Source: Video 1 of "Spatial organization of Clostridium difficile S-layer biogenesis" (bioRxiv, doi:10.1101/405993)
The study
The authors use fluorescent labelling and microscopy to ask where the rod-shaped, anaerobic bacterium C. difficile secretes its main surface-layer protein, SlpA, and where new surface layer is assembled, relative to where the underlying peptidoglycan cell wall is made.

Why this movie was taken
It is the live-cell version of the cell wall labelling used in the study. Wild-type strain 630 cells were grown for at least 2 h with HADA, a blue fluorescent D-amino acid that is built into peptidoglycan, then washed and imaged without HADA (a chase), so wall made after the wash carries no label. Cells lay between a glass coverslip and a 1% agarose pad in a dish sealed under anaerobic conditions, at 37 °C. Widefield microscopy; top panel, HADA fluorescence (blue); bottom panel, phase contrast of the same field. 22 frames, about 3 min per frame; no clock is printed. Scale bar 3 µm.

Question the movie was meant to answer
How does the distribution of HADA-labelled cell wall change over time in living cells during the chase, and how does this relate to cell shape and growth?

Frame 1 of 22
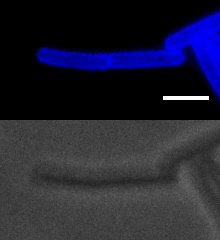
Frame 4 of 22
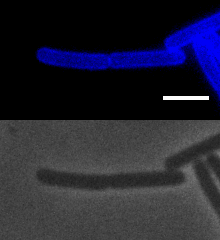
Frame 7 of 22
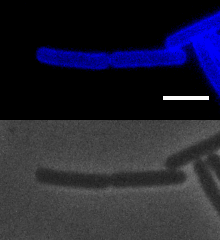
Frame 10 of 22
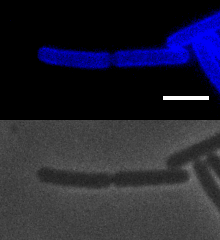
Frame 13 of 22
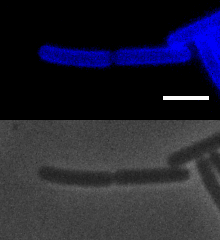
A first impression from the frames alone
The small length gain may be pole bulging rather than growth of the cylinders. Seen: nearly all of the roughly 0.2 µm gain falls in frames 1-10, the same window in which the notch forms, the cross-wall vanishes and the HADA-poor zone appears. Length is then flat to frame 22. Inference: when a flat septum is cut and turgor pushes its two faces into domes, the cell bodies move apart by a fraction of a micrometre with no side-wall insertion. The true elongation of the side walls could therefore be zero throughout. This differs from reading the gain as slow growth that stalls together with separation. It would also mean the side-wall HADA pattern says nothing about how C. difficile elongates. The gain is only a few pixels, so the timing needs measurement.

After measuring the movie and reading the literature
Dividing pair lengthens slightly, then stops
In the one pair of C. difficile daughters filmed, the pair lengthened by about 0.2 micrometres while the junction between them was being cut and then stopped; the gain probably comes from the junction, but slight growth of the cell bodies cannot be ruled out.

What could not be settled comes first. There is one pair, no second movie and no whole non-dividing cell in the field. Side-wall marks could be followed usefully in one of the two daughters. Nothing in the movie tests turgor or wall synthesis.

What is seen is clear. With both old poles tracked by registration, the pair gains about 220 nm by frames 10-13 and then stays level or falls slightly, 188 nm at frames 19-22. The slope is 30±3 nm per frame to frame 10 and -4.6±2.5 afterwards. The HADA dip at the junction deepens over nearly the same frames and levels near frame 10.5; the bright cross-wall fades between frames 7 and 9. The first reader's observation stands.

Where the length is added is less certain. The dark gap, 6-7 px wide, can hold the whole 3.3 px gain. In the left daughter, faint HADA texture near the junction had moved -0.70±0.58 px by the end, where even growth would give about +1.1 px. Against this, the same texture gave an implausible shrinkage at frames 10-14, so the test is biased by more than its error; the right daughter's texture (+1.09±1.24 px late) fits growth or none. The label edges do not move outward in either daughter, but they recede as the gap deepens and could hide growth of 2%. I put a junctional origin at 65% and slow side-wall growth at 25%.

The turgor idea is weaker. Most of the gain comes by frame 7, when the cross-wall is still bright, and that intact cross-wall has already moved off both poles. The HADA outline at the junction then narrows further with no gain. Near the junction more label is missing than added length explains, though display clipping and lost cytoplasmic signal may contribute. Unlabelled or remodelled wall, as the authors draw it, or early midcell insertion fits at least as well.

One caution is firm for this pair. Strain 630 on pads is reported to elongate 1.63 doublings per hour; this pair gained about 2% in an hour. The movie therefore shows little about side-wall growth. The paper's long-axis evidence comes from fixed Airyscan cells and is not affected. The cause of the slow growth is unknown.

Septum-to-pole reshaping is known in S. aureus and gradual septum resolution in B. subtilis and Listeria. What is left as new is one length-time curve.

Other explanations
1) Slow side-wall growth that stalls at the same time. FOR: 2% over 24 min gives the same ramp; right texture allows it; cross-wall moves off both poles while intact. AGAINST: left late texture; coincidence with gap formation. 0.25. Fast growth is excluded for this pair: strain 630 on pads elongates 1.63 doublings/h, predicting about x1.55 in 24 min against x1.02. 2) Unlabelled wall inserted at midcell before splitting. FOR: most gain comes before the cross-wall disappears. AGAINST: edge dip already rising by frame 4. Not separable from pole building; inside the 0.45. 3) Loosening or straightening of the joined pair. AGAINST: no change of bend. 0.05. 4) Focus, drift, display scaling. AGAINST: drift cancels; left pole agrees in two channels; defocused frames left out. The right pole is measured in phase only, beside a neighbour. 0.05.

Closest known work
Nearest: PMC4557339 (opened by word search): S. aureus flat septum is reshaped to a curved surface, needing hydrolysis and turgor; splitting under 2 ms in a coccus. Same: septum becomes curved pole. Different: here gradual, in a rod, and mechanism untested. PMC4999543 (opened by word search): B. subtilis and Listeria resolve a flat septum gradually; C. difficile did not appear in the passages read. PMC7445750 (opened by word search): the source; same pair, no length found. PMC12140426 (opened by word search): strain 630 single-cell elongation 1.63 doublings/h; healthy growth, unlike this pair. PMC8262956 (opened by word search): CwlA cuts wall between C. difficile daughters. PMC10693644 (opened by word search): RodA/PBP2 mediate elongation. Left as new: only the length-against-time curve of one separating C. difficile pair.

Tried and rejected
Threshold-crossing pole positions (right pole too noisy). Registration of side wall next to the junction (slides along featureless wall: left throughout, right in early frames). Texture correlation of about 0.9, which only reflected cell outline; redone with lengthwise high-pass. Right-daughter stretch anchored to the left pole (0.96-1.05); redone from its own pole, still undecided. My first reading of the label edge as proof of no cylinder growth was withdrawn: the edge moves as the gap deepens. Absolute HADA loss not used (clipping, possible per-frame scaling). Ten searches found no paper measuring C. difficile pair length through separation.

